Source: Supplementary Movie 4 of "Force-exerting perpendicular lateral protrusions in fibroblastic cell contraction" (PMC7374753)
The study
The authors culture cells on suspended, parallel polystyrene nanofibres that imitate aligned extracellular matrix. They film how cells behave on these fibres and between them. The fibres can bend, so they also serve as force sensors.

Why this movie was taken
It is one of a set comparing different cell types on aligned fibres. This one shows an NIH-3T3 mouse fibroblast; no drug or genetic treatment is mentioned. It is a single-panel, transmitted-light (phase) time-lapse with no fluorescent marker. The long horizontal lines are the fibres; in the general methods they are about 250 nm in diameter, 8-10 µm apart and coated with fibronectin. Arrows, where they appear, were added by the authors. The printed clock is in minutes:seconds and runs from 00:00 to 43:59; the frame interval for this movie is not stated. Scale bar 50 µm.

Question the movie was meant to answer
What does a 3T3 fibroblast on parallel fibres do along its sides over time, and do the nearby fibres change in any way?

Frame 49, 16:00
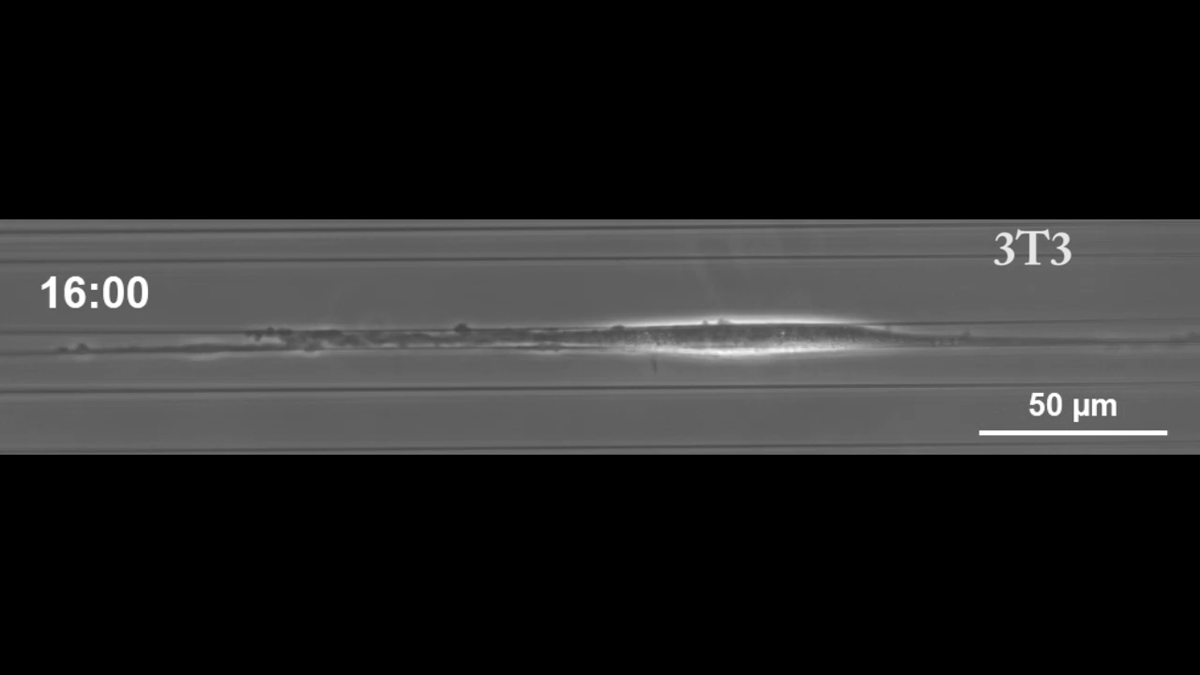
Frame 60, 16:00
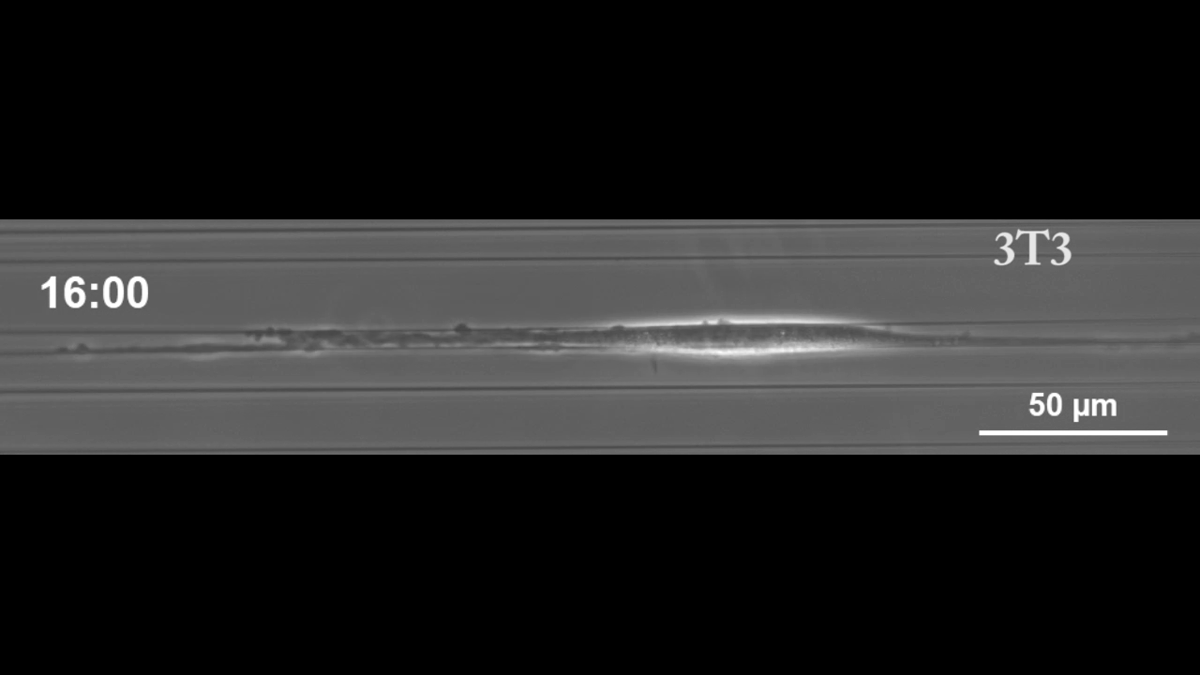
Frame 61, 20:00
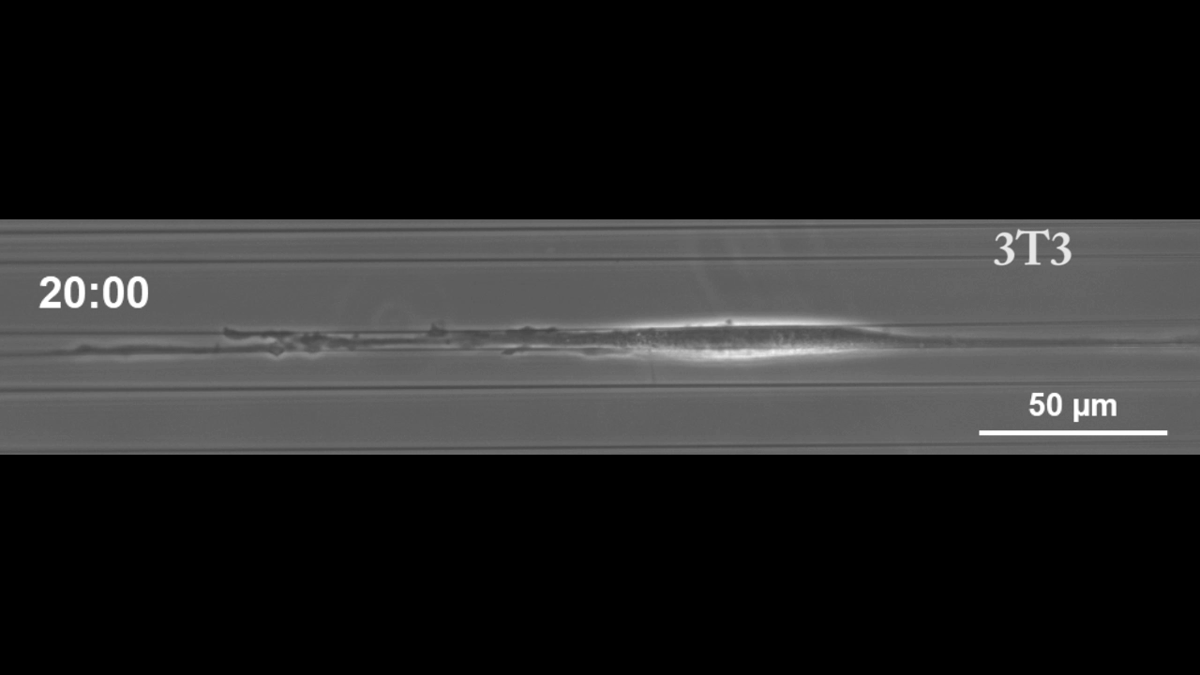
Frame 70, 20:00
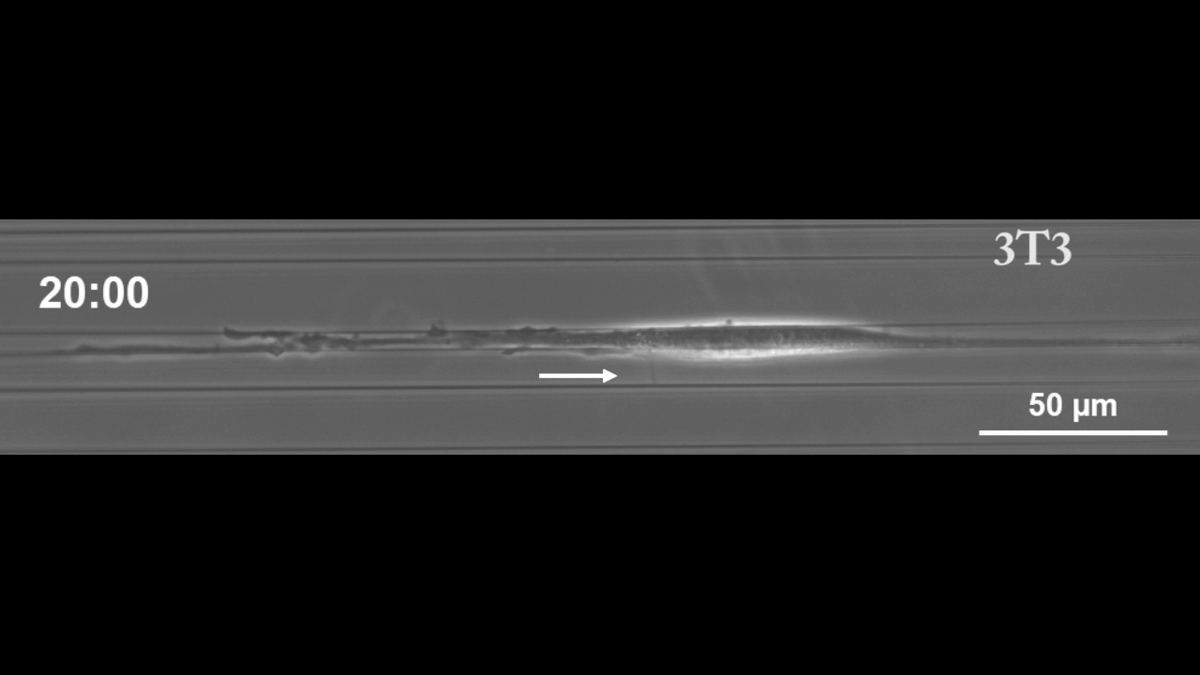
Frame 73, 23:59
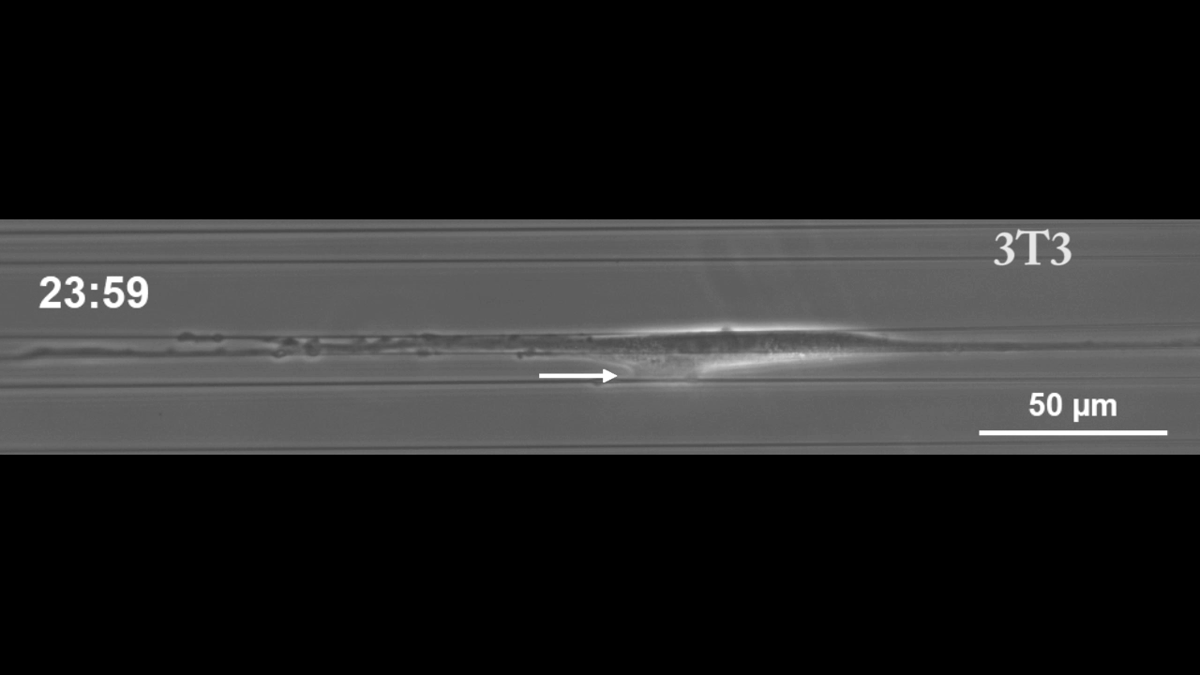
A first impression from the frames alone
A single thread seems to load the fibre before any sheet is visible, and a broad sheet stands there one time point later. Frames: a spike stands in the gap at 16:00. At 20:00 a thinner, fainter thread stands in nearly the same place and almost spans the gap, and the free fibre has already moved a few tenths of a micrometre toward the cell, most of all beside the thread. By 23:59 a sheet bridges the gap and the deflection is several times larger. Established knowledge: filopodia can transmit myosin-based pull through integrin contacts, and bent fibres report force. Inference: the contact may be tested under load before the sheet is built, so that tension acts as a checkpoint. The thinning between 16:00 and 20:00 could be a ruffle strand drawn taut or a new filopodium. A thread that bears load and is then replaced by a sheet in under 4 minutes fits the purpose of the assay, but the order of events within that interval is unexplained.

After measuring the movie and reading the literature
One thread probably bends the neighbouring fibre
In one fibroblast, the neighbouring fibre had moved about 0.4 µm towards the cell when only a thin side thread was visible, one time point before a broad sheet bridged the gap, but other fibres moved too, so the thread's pull is likely and not proven.

The tests that would settle this could not be run: faster filming of the event, cutting the thread, comparing loaded threads with threads that fail, and inhibiting myosin or Arp2/3. The control that could be run, fibres away from the contact, came out partly against the claim.

The movie shows one event in one cell, at 12 time points 4 minutes apart. At 16:00 a dark spike hangs in the gap, short of the free fibre. At 20:00 a thinner thread at almost the same place reaches the fibre's edge, with no sheet visible. At 23:59 a broad sheet bridges the gap there.

The free fibre stayed within about 0.15 px of its starting position for 16 minutes, then moved 0.36 µm towards the cell (median) at 20:00, 0.43 µm near the thread, and 1.6-1.8 µm at 23:59. With the thread columns removed, the 20:00 shift is a tent with its apex at x=640 (600-670), matching the thread at ~653; at 23:59 the apex is at 660. At 16:00 there is no tent.

Several measurements weaken the reading. Most of the 20:00 shift runs along the whole field; only 0.10-0.15 µm is local. The tent extrapolates to a span of about 1 mm, longer than the 350 µm in the Methods. Unattached fibres above the cell also moved towards it, by 0.9-1.2 px at 20:00, starting before contact. The held fibre moved the opposite way to the neighbour, but the free upper fibres moved that way too, so this is not a clean reaction. I cannot explain the upper fibres' movement. Opposite directions above and below rule out rigid drift.

In Movie 10, the neighbour fibre moves about 0.07 µm after engagement and before the labelled lamellum, but a second fibre moves 50-70% as much. I count no clean repeat.

The source paper covers most of this. It describes the twine-to-sheet sequence, plots 'Twine forces' in Fig. 6a, and shows this cell in Supplementary Fig. 1. It counts a twine as force-bearing only above 2 µm, so this shift falls below its threshold; I did not find it reported.

The checkpoint is inference. One event fits equally well with load and widening both following adhesion. Related ideas are in print: myosin IIA-dependent filopodia adhesion and tension-stabilised filopodia adhesions. A 2014 paper, seen only as a cited title, concerns fibroblasts probing rigidity with filopodia.

Verdict: the observation is there, early thread loading is likely (about 75%), its cause and the checkpoint are untested. This is a new measured case of a known kind, of low interest.

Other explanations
1. Shared fibre movement, drift or focus change as the main cause (about 12%). For: fibres above the cell shift 0.9-1.2 px at 20:00 and had begun to shift by 16:00; most of the neighbour's shift is spread along the field. Against: opposite directions above and below the cell rule out rigid drift; shifts do not grow with distance from the centre, as a magnification change would; the neighbour was flat to about 0.15 px for 16 min; its apex sits at the thread and recurs at 23:59, while U2 has no clear apex.
2. A faint thin sheet already present at 20:00 (about 13%). For: phase contrast may miss a thin lamellum, and the flanks of the thread are slightly bright, though a halo could do the same. Against: the profile shows one narrow dip.
3. The thread at 20:00 is new, and not the 16:00 spike drawn taut. Cannot be separated at 4-min sampling; they stand about 2 px apart. It does not affect the loading claim.
4. Load and widening both simply follow adhesion, with no checkpoint. Fits the data equally well; the default reading.

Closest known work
Nearest: PMC7374753 (opened; the source). Same structures and same cell, twine forces plotted; it counts only ≥2 µm deflections and draws force after widening. Left as new: one sub-threshold shift, centred on one thread, one time point before the broad sheet.
PMC6689027 (opened, passages): myosin IIA force at the filopodium base is needed for adhesion to fibronectin beads; its discussion says tip attachment may give a possibly force-dependent signal that triggers lamellipodia. Close to the checkpoint idea; differs in beads and induced filopodia. Its reference list names Wong, Guo and Wang 2014, 'Fibroblasts probe substrate rigidity with filopodia extensions before occupying an area'. One search did not find it and I have not read it; by title it may be the nearest prior claim for the checkpoint.
PMC4167701 (opened, passages): filopodia are said to develop tension that ruptures or stabilises adhesions; shaft adhesions are overrun by the lamellipodium and mature only where it cycles, which depends on myosin light chain kinase. Differs in flat substrates and no fibre deflection.
PMC8394122 (opened, short passages): microspikes as functional precursors of protrusions that probe and anchor in basement membrane; epithelial acini, not fibres.

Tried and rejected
A first tracker with ±7 px search lost the neighbour fibre under the sheet after 24 min, and U1 near the '3T3' label; those values were not used. The far lower fibre was rejected as a control because it lies beside the black border. A tent fit to U2 did not clearly beat a line. The held fibre's opposite shift was first read as a reaction force; I no longer count it as evidence at 20:00, because the free fibres moved the same way. Movie 10 was first counted as a weak repeat and is now counted as not clean. Some Movie 10 traces jump near 255-275 s, where the tracker switched lines, and label text disturbs some twine-row readings at 33-64 s. Movie 9 fibres were located but not tracked. Force in nN was not calculated: span and tension of this fibre are unknown.

